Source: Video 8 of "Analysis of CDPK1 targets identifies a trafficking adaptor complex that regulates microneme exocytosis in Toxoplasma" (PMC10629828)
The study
The authors look for targets of the calcium-dependent kinase CDPK1 in this parasite and test how some of them, including HOOK, a protein resembling adaptors for dynein transport in other organisms, bear on micronemes, the secretory organelles used in motile stages.

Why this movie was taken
It is one of a set comparing parasite lines and treatments by live microscopy. Intracellular parasites, grown in human foreskin fibroblasts, carry an HA-mAID tag on the N terminus of HOOK, so that auxin can deplete it; here they were pre-treated with vehicle, not auxin. They are stimulated with 500 µM zaprinast, a phosphodiesterase inhibitor that raises intracellular calcium. The methods figure gives the addition time as 30 s or 1 min into imaging, without saying which applies here. The single channel shows CLAMP-mNeonGreen, an integral microneme protein tagged at its own locus, in false colour (apparently dark purple low, yellow high). Host cells are not labelled. The matching figure uses maximum intensity projections; the movie is probably the same. Printed clock 0 to 144 s; scale bar 5 µm.

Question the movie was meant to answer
How is the CLAMP signal distributed within the parasites over time, and does this change after zaprinast?

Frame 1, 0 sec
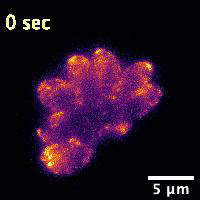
These *Toxoplasma* tachyzoites share a vacuole inside an unlabelled fibroblast, apparently grouped as a rosette with their apical ends facing outward. Each parasite stores adhesins and other proteins for motility, invasion and egress in micronemes, small vesicles concentrated toward the apical end, where they can fuse with the plasma membrane. CLAMP, an integral microneme protein, reports where these organelles lie, although individual vesicles are too small and crowded to resolve here.

Zaprinast should raise cGMP and, through the parasite's cGMP-dependent kinase, release calcium (PMC4850295). From other work, calcium activates CDPK1, which is needed for microneme secretion. HOOK resembles adaptors that link cargo to dynein, and parasites lacking it have disordered apical micronemes (PMC10294612), so it may help position micronemes near the apical tip. Without auxin, HOOK should still be present, making this the reference for whether a calcium rise redistributes CLAMP.

At 0 s the parasites are at rest, before either possible addition time. CLAMP is enriched in many of their rounded outer ends, and at least three parasites along the upper and right edge already carry a compact spot at the tip. Much of the pool still spreads as grainy patches and streaks down the cell bodies, with the centre of the rosette dim. So some apical packing exists before any stimulus, and a response would have to exceed it. Patches within the cluster are probably the apical regions of parasites tilted or lying at other depths, overlapped by projection.

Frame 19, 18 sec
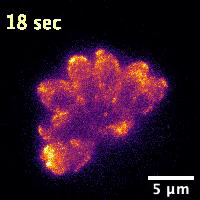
The parasites are still in the resting period, before either possible zaprinast addition, so any change here is the baseline rather than a response to calcium. Within 18 s their CLAMP pool shifts locally, with gains and losses at different tips. The tip spots of the two uppermost parasites stand out more by 6 to 12 s and ease back partly by 18 s, while a parasite at the right edge gains signal at its outer end. Its larger neighbour does the reverse: a compact tip spot and a separate patch behind it give way to a broader, grainy band down the cell body. The rosette stays together.

Micronemes are probably being jostled or carried over short distances. The tracks could be the cortical microtubules beneath the parasite surface or actin filaments: from other work, microneme vesicles in resting vacuoles can move on actin at about 0.4 to 1.3 µm/s (PMC6744512), enough to cross a few µm in 6 s. Slight tilting or a focus shift could also reshape these patches. The signal rises by about a third over the whole rosette and in the haze around it, too broadly and quickly for new CLAMP synthesis; a change in focus is likelier. Later apical accumulation should therefore be judged by its distribution within each parasite, not by brightness alone.

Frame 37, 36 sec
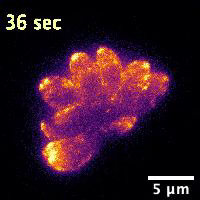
The parasites' apical CLAMP grows brighter, but the clearest redistribution is in the leftmost one, whose tip spot strengthens relative to its own body between 24 and 36 s. In the two uppermost parasites the spots brighten together with the cell bodies and are no more concentrated than at 12 s, so they do not show micronemes newly gathering. In the large right-hand parasite the broad band resolves again into a tip spot, with clumps behind it along one side, regaining part of the compactness it had at 0 s.

Between 24 and 30 s the whole rosette and its surrounding haze brighten abruptly, by about 11%. A sudden rise at 30 s also occurs in the parental TIR1 line given either zaprinast or solvent alone, so it probably reflects disturbance or refocusing as liquid is added rather than a calcium effect. It suggests addition just before the 30 s image, without proving it; if so, calcium signalling could contribute to the later changes.

Grainy CLAMP still fills the cell bodies, and thin streaks now trace some parasite margins. These probably mark vesicles along the parasite cortex, perhaps on microtubules, the likely tracks for HOOK-linked dynein, though transport itself is not resolved. The parasites also shift slightly within the rosette, so tilt or focus could account for some sharpening. None has left it.

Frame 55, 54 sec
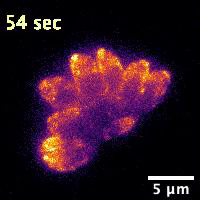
The parasites' micronemes are still being rearranged, but apical gathering is uneven and reversible. The two uppermost parasites keep compact CLAMP spots while their outer ends narrow, and a grainy strip runs back from the tip along one side in the left one and in the large right-hand parasite. By contrast, the leftmost parasite holds its tip spot until 48 s, then shows a diffuse apical cap at 54 s, so the strengthening noted at 36 s was not lasting there. The brightest parasite's large apical patch breaks into clumps.

The sharpest change comes between 48 and 54 s, when the streak and the thin sliver below the leftmost parasite give way to one curved band, probably a parasite outline rotating or shifting into view. Such turning could also make the tips look narrower. If zaprinast entered at 30 s, rising calcium may be starting parasite movement; if at 1 min, this is still baseline. All remain in the rosette, and microneme secretion cannot be judged from CLAMP alone.

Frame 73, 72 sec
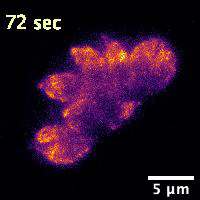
The parasites have begun to move strongly, and by 72 s both possible zaprinast addition times have passed, so a calcium-triggered start of motility is a reasonable reading. Change is modest up to 60 s, then quickens: the right-hand parasites shift outward by about 2 µm into one broad lobe, while the band between the leftmost parasite and the lower pair draws inward. From other work, calcium activates both microneme secretion and the actin-myosin motor that drives gliding. No parasite has left the rosette.

CLAMP does not tighten further at the apical tips. The compact spots of the upper parasites fade or break into clumps behind the tip, and by 72 s the leftmost parasite's main CLAMP patch sits behind a small, dim point. That point could be an extended apical end, perhaps including the protruding conoid, or a tip tilted by movement. The brightest parasite's patch splits and dims, but turning, focus and secretion cannot be separated here.

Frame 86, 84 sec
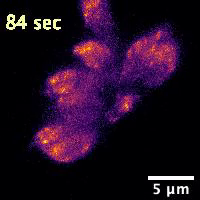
The first parasite glides out of the rosette, so the calcium-triggered motility has now become probable egress. At 78 s the middle parasite along the upper edge pushes about 1 µm outward, with its CLAMP patch behind a faint leading end. By 84 s that patch lies at least another 4 µm out and a dimmer body trails behind. That is roughly 0.8 µm/s or more, fitting actin-myosin gliding better than drift. From other work, micronemes also release the perforin-like protein PLP1, which helps breach the vacuole membrane; neither that membrane nor the host's is labelled here.

Its neighbours stay but turn: the right-hand pair parts along a cleft, then overlaps again as its outer end extends, and the leftmost parasite draws in and loses its pointed end. CLAMP stays apically biased, with a streak at the upper-left parasite's tip and a brief, sharp spot in the lower pair, but shows no uniform tightening across parasites.

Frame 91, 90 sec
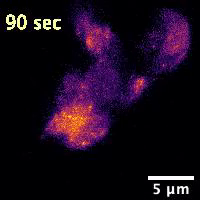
The rosette is coming apart as its parasites move strongly, consistent with egress driven by calcium-stimulated motility. The first escapee's CLAMP-rich front has left the field, and a dim lobe beyond the upper-left parasite could be its trailing end or that parasite's own extending body. The right-hand pair, broad at 84 s, becomes one dim, curved body with only faint signal beside it, so one member has probably glided away or turned out of the imaged depth.

The leftmost parasite's separate CLAMP patches disappear while a large, bright patch forms over the lower pair. It has probably slid across them, so summed signal from overlapping bodies explains this better than micronemes massing within one cell. Several remaining groups also shift about 2 µm in the same direction, suggesting that part of the motion comes from the vacuole, host cell or stage.

Compact CLAMP persists in the small lower-right profile, but elsewhere it is mostly diffuse. Tilt and depth prevent reading this as micronemes dispersing or being secreted.

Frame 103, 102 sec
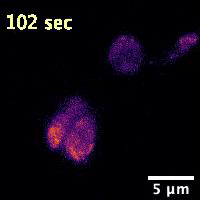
Most of the parasites have now left, so this is probably egress in full progress. The upper-left and right-hand parasites are reduced by 96 s to faint, elongated trailing signals at the field edge, and by 102 s these are gone. The small lower-right parasite follows: its CLAMP sits at the leading end, with a sharp spot at the tip at 96 s and a dim body behind, and it then travels about 5 µm in 6 s. That pace, roughly 0.8 µm/s, again fits gliding, with the microneme-rich apical end in front.

The departures uncover a smooth, dim, round body about 4 µm across. It is probably the residual body, cytoplasm left at the rosette's centre after division, although a parasite seen end-on remains possible.

The lower cluster resolves into at least two bodies, supporting overlap as the cause of its bright 90 s patch. By 102 s their CLAMP is strongest at the ends facing away from the round body, consistent with apical bias. The cluster's dimming could reflect lost overlap or depth, so it does not show secretion.

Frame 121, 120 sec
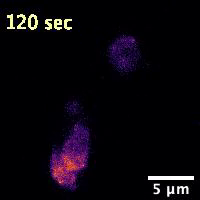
The last clustered parasites now pull away, extending egress to almost the whole rosette. Little changes to 108 s; then by 114 s the left member slides about 3 µm past its neighbour (roughly 0.5 µm/s), and both lie with CLAMP-rich ends forward and dim bodies behind. They advance together only about 1 µm more by 120 s, slower than the earlier escapees, perhaps still squeezing through host cytoplasm.

As they separate, a dim fragment a little under 2 µm across stays behind at their former rear ends, probably residual cytoplasm. The larger round body also stays put and remains dimmer than the parasites, but its CLAMP is not even: the half facing away from the departing pair is stronger, most clearly as a crescent at 114 s. A residual body can itself hold micronemes (PMC6744512), so residual cytoplasm remains possible, as does a non-motile parasite with a weak apical pool.

At 108 s an elongated parasite crosses the field's edge, CLAMP-rich end first; it is probably the last escapee on a curved path, as gliding often is.

CLAMP forms a compact spot in one parasite at 108 s, then spreads into clumps as they overlap, so apical bias persists without stable tightening.

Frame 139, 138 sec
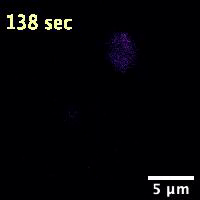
The last two motile parasites leave the field, so egress is complete for the parasites that responded visibly here. The leader is already crossing the field's edge by 126 s, its CLAMP strongest in front, while its partner advances less than 1 µm and stays in contact behind. The follower then accelerates: if the small piece at the edge at 132 s is its rear, it covered about 6 to 7 µm in 6 s, a little over 1 µm/s and below the roughly 2 µm/s peaks measured in a three-dimensional gel (PMC3906025). Before that, its frontal CLAMP patch spreads into a weaker band with separate clumps, partly because the overlap with its partner is lost. Its micronemes remain biased forward without packing into a tip.

The round body stays but changes from a dim-centred disc to an oval of about 3 by 4.4 µm. Its CLAMP remains stronger at the same end as before and draws into a small patch there at 126 and 132 s, though this is hard to make out at 138 s. A repeated polar patch weakens the residual-body reading: a tilting, non-motile parasite is now at least as plausible. The smaller fragment barely moves, as expected of leftover cytoplasm; its flickering and fading could reflect focus.

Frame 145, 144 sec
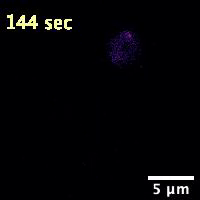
The one body left behind still does not glide, even though its neighbours have all gone, but it looks more like a parasite than it did at first. Over these 6 s it stays within about half a µm of its place and shortens slightly, although its edge is now too dim for a firm shape. A small CLAMP spot stands out at the end that has been stronger since about 114 s, where a similar patch was seen at 126 and 132 s, and a dim area lies behind it. These could be a few apical micronemes and the nucleus, which excludes them, in a tilting parasite that did not respond. The signal is weak, and a residual body holding some micronemes in the emptied vacuole remains possible. The smaller fragment is no longer detectable, probably through drift, fading or loss of focus.

Overall, with HOOK presumably present, CLAMP stayed apically biased through probable egress. Compact tip spots were there from the first frame and came and went, so this movie alone does not show a lasting calcium-driven gathering.

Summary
*Toxoplasma* tachyzoites store motility and invasion proteins in micronemes, which are biased toward the apical end. Zaprinast should raise cGMP and then calcium (PMC4850295); from other work, this activates CDPK1, microneme secretion and actin-myosin gliding. At 0 s CLAMP is enriched in the outward-facing ends of the rosette's parasites, several already with compact tip spots, but also spreads down their bodies. Up to 54 s these spots come and go in different parasites, with grainy strips behind some of them; the clearest gain is in the leftmost parasite at 30 to 48 s, and it is lost by 54 s. From 60 to 72 s the parasites start to move strongly. The first pushes outward at 78 s and is largely out of the rosette by 84 s. Most have left by 102 s, and the last two motile parasites move out of the field between 120 and 138 s, CLAMP-rich ends leading. Exit speeds near 0.8 µm/s fit gliding, so this is probably egress, although neither the vacuole nor the host membrane is labelled. One dim body, with slightly more CLAMP at one end, remains at 144 s.

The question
The movie answers this partly. CLAMP is apically biased throughout, with a substantial pool down the cell bodies (0 s). Tip spots are present before stimulation, change unevenly and partly fade or spread into clumps (72 and 84 s). Across the rosette, the share of CLAMP in tip spots before exit does not exceed its value at 0 s. In the parental TIR1 line given zaprinast (Video 5), that share roughly doubles from 36 s to 60 s, so a gathering can be seen with this reporter; in the same HOOK line given solvent (Video 7), it drifts up more slowly. During exit CLAMP is mostly a broad patch in the leading part of the cell (84 and 120 s). The movie therefore shows uneven, transient apical gathering but cannot assign it to zaprinast, partly because turning, focus and projection reshape the signal. A sudden overall brightening at 30 s, shared with several sister movies, suggests addition near then. Motility is the clear response: the solvent-treated rosette stays in place for 144 s. The auxin-treated, zaprinast-stimulated vacuole (Video 9) begins to break up only at about 102 to 108 s, and some parasites remain at 144 s. That fits HOOK aiding prompt egress, as its deletion reduces egress elsewhere (PMC10294612), but one vacuole per condition cannot prove it.

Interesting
First, siblings sharing one vacuole leave over roughly 50 s (78 to about 132 s). They might differ in calcium response or motor activation, or later ones might be physically obstructed. I am confident of the spread, not the cause. Imaging a calcium reporter with a vacuole-membrane marker would separate these.

Second, the body left behind stays dim and does not glide, yet CLAMP is repeatedly stronger at one end from about 114 s, with a small patch at 126, 132 and 144 s. It could be a parasite with few micronemes or unable to respond, or a residual body, which from other work can itself collect micronemes (PMC6744512). Its persistence is clear, its identity uncertain. DNA and inner-membrane-complex markers would decide.

Third, at 54 s CLAMP forms strips running back from the tip along one side of some parasites. Micronemes may follow only some cortical microtubules, or actin filaments, but tilt could produce the same asymmetry, so confidence is low. Fast three-dimensional imaging with labelled tubulin and actin, with and without HOOK, would test this.

